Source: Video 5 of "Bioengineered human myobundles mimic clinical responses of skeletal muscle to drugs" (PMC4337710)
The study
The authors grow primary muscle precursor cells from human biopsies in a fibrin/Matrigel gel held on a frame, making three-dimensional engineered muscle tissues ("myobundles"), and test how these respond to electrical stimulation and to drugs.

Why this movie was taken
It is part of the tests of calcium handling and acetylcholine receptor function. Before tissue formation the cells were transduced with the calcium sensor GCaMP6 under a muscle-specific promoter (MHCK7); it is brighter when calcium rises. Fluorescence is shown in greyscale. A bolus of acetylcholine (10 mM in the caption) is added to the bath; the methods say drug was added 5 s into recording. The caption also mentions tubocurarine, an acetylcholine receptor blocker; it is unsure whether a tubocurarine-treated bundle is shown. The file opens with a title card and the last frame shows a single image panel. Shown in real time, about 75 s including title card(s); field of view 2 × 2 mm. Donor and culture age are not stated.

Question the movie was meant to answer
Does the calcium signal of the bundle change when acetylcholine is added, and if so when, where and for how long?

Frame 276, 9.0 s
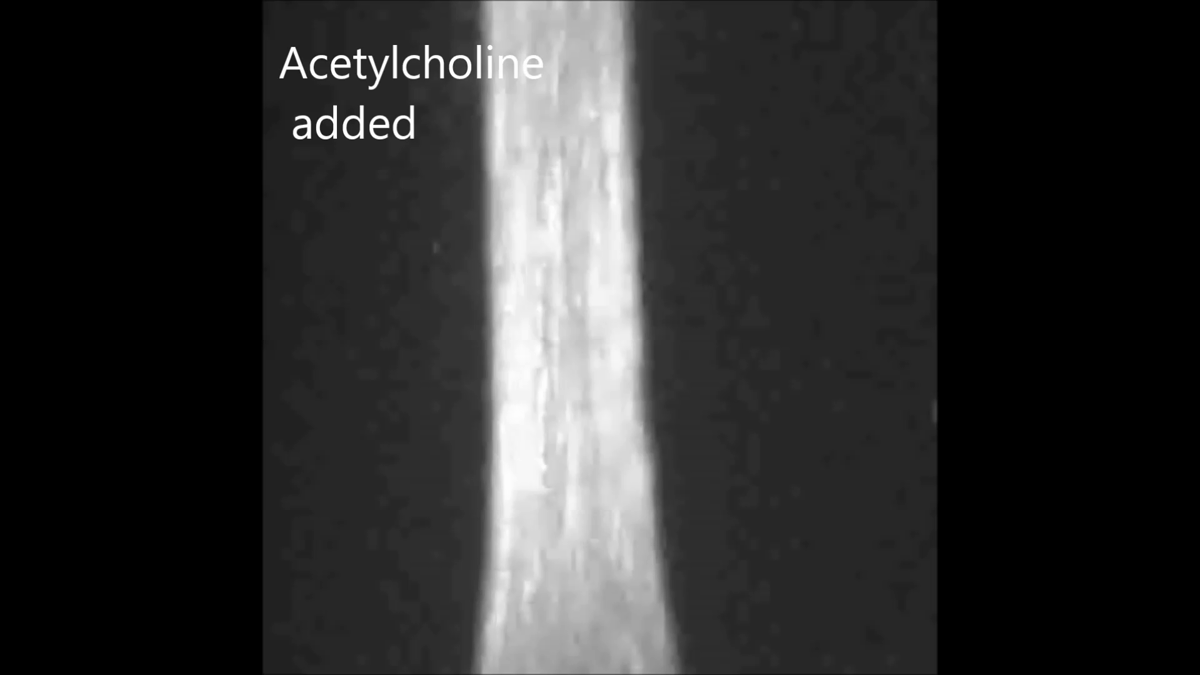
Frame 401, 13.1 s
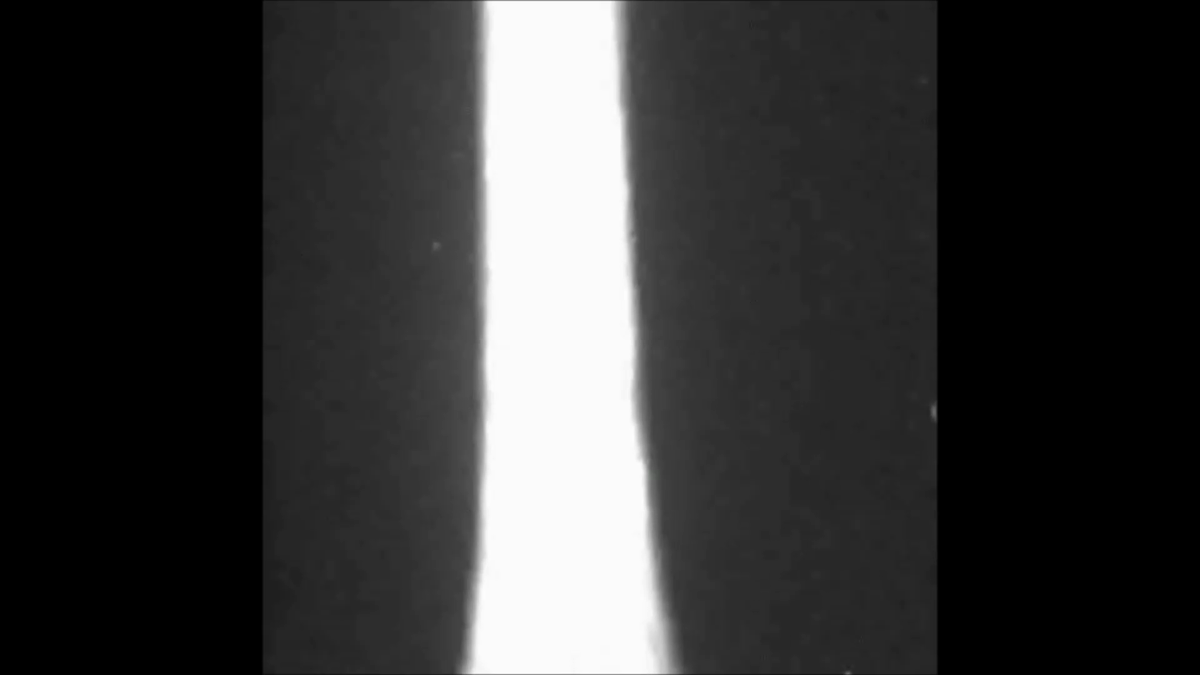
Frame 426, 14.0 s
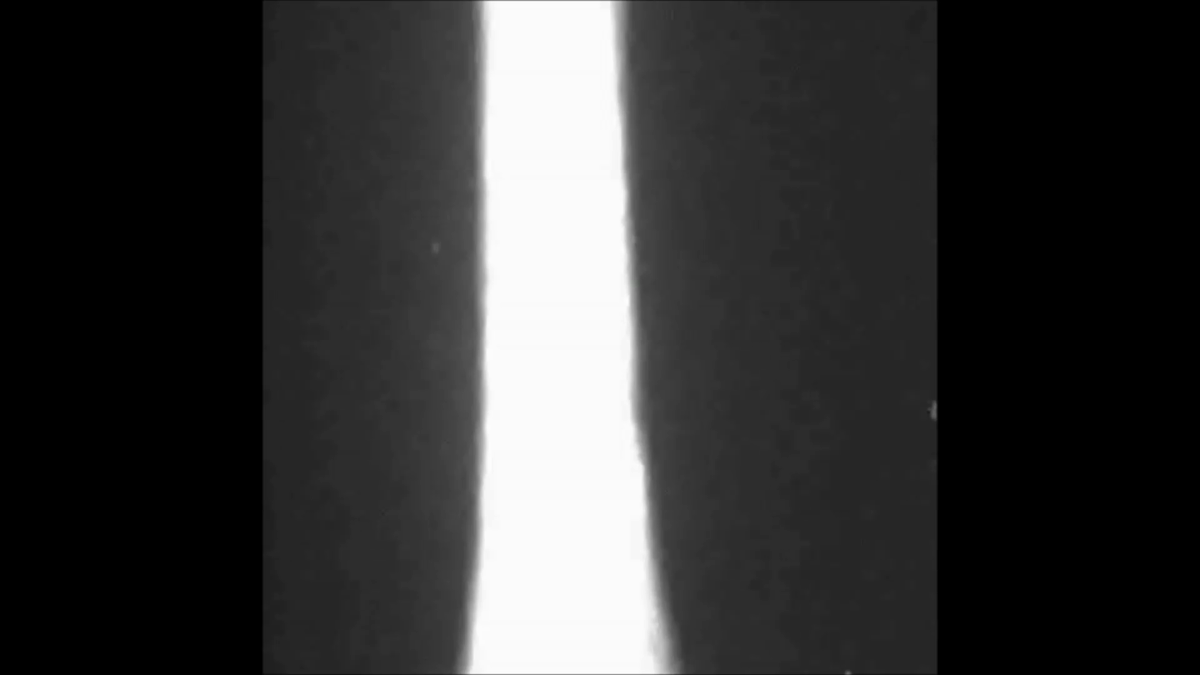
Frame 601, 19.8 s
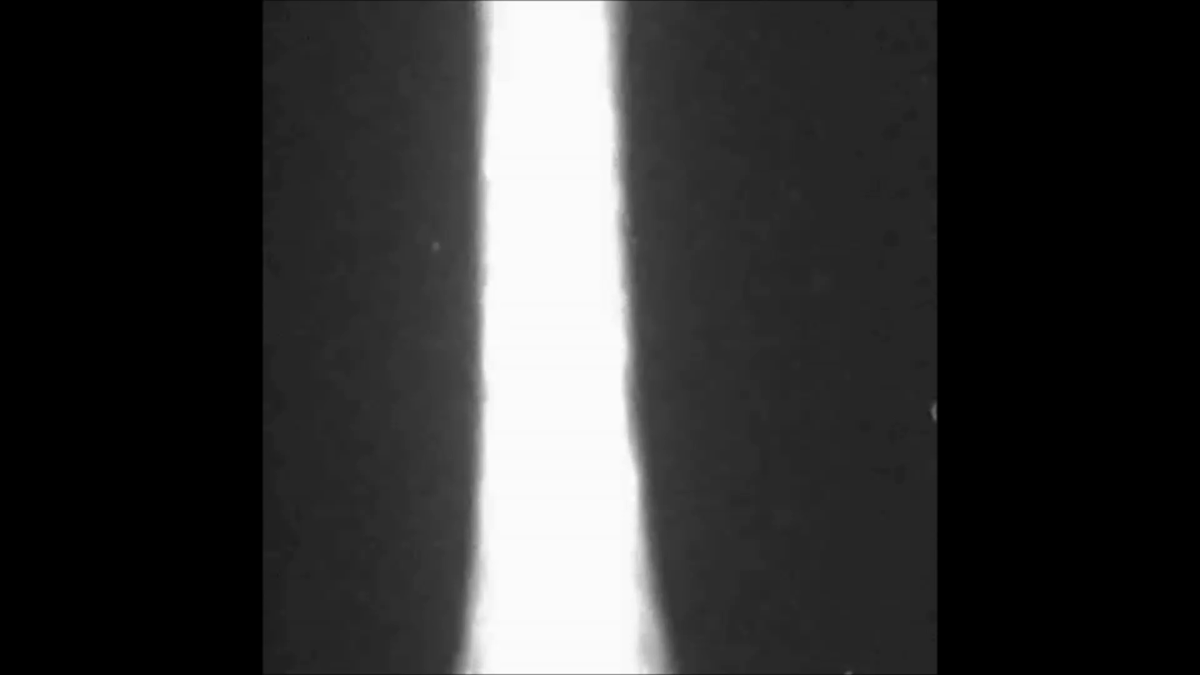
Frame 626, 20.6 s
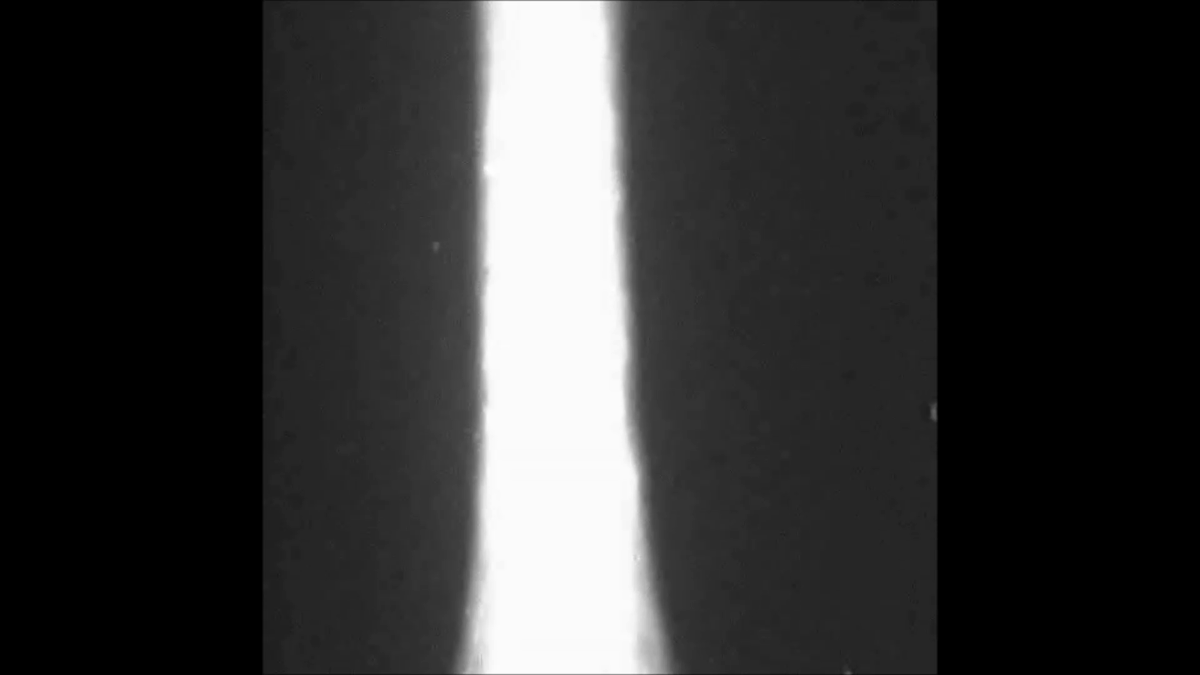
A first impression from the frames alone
The first myotubes to respond lie where the last bright patches remain 39 s later. Seen: at about 8.5 s the earliest bright lines form two lengthwise pieces just to one side of the axis, with a dimmer gap between them. At 41 to 47.7 s, after most of the tissue has dimmed, the two brightest patches (a rod of roughly 0.3 mm and a second patch toward the wide end) lie at nearly the same places, with a similar gap. Inference: a subset of myotubes may respond first and recover last, for example more mature fibres or fibres rich in receptors. The notes attribute late unclipping mainly to high resting brightness and do not link it to the early line. The rival explanation is simple: shallow or sensor-rich cells cross a visible threshold first and drop below the ceiling last. The positional match is judged by eye from small panels.

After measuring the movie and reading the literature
First and last bright muscle fibres only adjoin
In one lab-grown human muscle given acetylcholine, the first thin fibres to light up lie beside or partly under two broad patches that stay bright longest, but the match is loose, the recording is clipped white there, and a similar weak link appears under electrical stimulation, so it does not show that the same fibres respond first and recover last.

First, what could not be tested: whether the same fibres recover last. That needs unclipped recovery, and both late patches still peak at the ceiling at frame 1441. Receptor content and maturity were not stained.

When acetylcholine reaches this engineered muscle, thin fibres left of the axis light up at frames 253-265, and about 39 s later two broad areas, mainly left of the axis, are last to dim. That much is seen, in one bundle.

They are mostly not the same objects. Early features are 24-38 um wide, late ones 68-92 um. Only 2 of 5 early segments are brighter late than the tissue on both sides, one of them marginally; the largest has a brighter left neighbour. Gaps are offset, and a third late area had no early line. The early fine pattern matches frames 261-273 at 0.69-0.46, so the method works, but the last frame only at 0.13.

Across the bundle, early rise and late brightness correlate negatively (about -0.2), while resting brightness predicts late brightness at 0.73. Margins rise early and clear first.

Several measurements favour the finding. Overlap exceeds area expectation, though 4-8 % of shifts do as well. All flips match worse. After baseline and position, residuals are 0.22-0.30 overall and 0.29-0.36 in the core, falling to 0.10-0.19 without the upper rod. Earlier onset also goes with later fall (-0.36), nearly vanishing (-0.08) with baseline and position removed, in the 42 % of tissue measurable. A regional association is therefore plausible; a cellular one is not shown.

Controls reduce its meaning. In Video 3, electrical stimulation gives the same dependence on resting brightness (0.65-0.75) and, in the clean train, an early-late partial of 0.19 with no drug at all. This control is one train and lacks position terms. In the unclipped tubocurarine bundle, 19 streaks show no tendency for early starters to recover late (rho 0.34, p 0.16), though receptors were blocked. Video 4 has no recovery.

The paper plots whole-bundle acetylcholine traces and amplitudes; I found no spatial order in the passages read. A related study attributes the slow decline to acetylcholine dilution. Figure 1 shows uniform fibre density, so I do not claim a denser core.

I conclude, at about 65 %, that thin in-focus fibres lie beside tissue that is bright at rest and leaves the display ceiling last. Focus depth, a drug front and sensor load are inferences. Receptor-rich or mature fibres are unsupported but not excluded.

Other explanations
1. Same receptor-rich or mature myotubes are first and last. For: 2 of 5 segments are late maxima against both neighbours; residual 0.22-0.36. Against: 3 of 5 are not; fine-scale r 0.13; widths differ about 2-4 fold; no link in 19 tubocurarine streaks, a receptor-blocked and so partial control. Unclipped and stained tissue was not available. About 10 %.

2. Regional: the left neighbourhood got acetylcholine earlier or in higher dose, so began earlier and stayed bright longer. For: onset gradient; onset against fall-time -0.36, shrinking to -0.08 once baseline and position are removed. Against: margins start early but end first. Flow not recorded. About 15 %.

3. Sensor-rich cells cross a visible threshold first and leave the ceiling last (first reader's rival). For: late map follows resting brightness. Against: relative-change onset gives similar results and early segments are barely brighter at rest. Accounts for the late map only; part of the best explanation.

4. Chance or codec smear. For: 4-8 % of shifts match as well. Against: phase-scrambled maps are beaten in most regions, and all flips. About 10 %.

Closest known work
PMC4337710 (source, passages opened): same bundle type and movie, whole-bundle time course; no spatial order.

PMC5760720 (nearest other; passages opened): stem-cell muscle bundles, MHCK7-GCaMP6, 10 mM acetylcholine, fast rise and slow decrease attributed to dilution in the bath. Same kinetics; no fibre-by-fibre link seen.

PMC6516829 (passages opened): 3D human muscle, MHCK7-GCaMP6, acetylcholine images at 0-3 s and a trace; no onset-recovery link seen.

PMC13264364 (passages opened): 2D human myotubes, carbachol with tubocurarine, per-myotube amplitudes; no onset-recovery pairing seen.

Six searches read as titles and openings; none described first-responding, last-recovering myotubes. What is left as new: only an unproven regional association in one clipped bundle.

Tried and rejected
- Straightening as the cause of mismatch: without it, and with +-40/12 px tolerance, the late match rises only to 0.21.
- Blind measurement: rejected by the 0.69-0.46 positive control.
- Gain drift: off-bundle background about 37-48, highest when the bundle glows.
- Splice: none in the untreated part between 153 and 1445; other large jumps are the response itself.
- Clipping in the tubocurarine bundle: none, tissue maximum 225.
- First tubocurarine segmentation merged most tissue; replaced in a check.
- Video 3 first 10 Hz train: early frame 76 % clipped, so not relied on.
- Repeated frames before onset make onset times coarse.
- Internal axial registration impossible while clipped.
Corrections to my first draft: six searches, not seven; early segments slightly brighter at rest in part; stronger core residuals now reported.

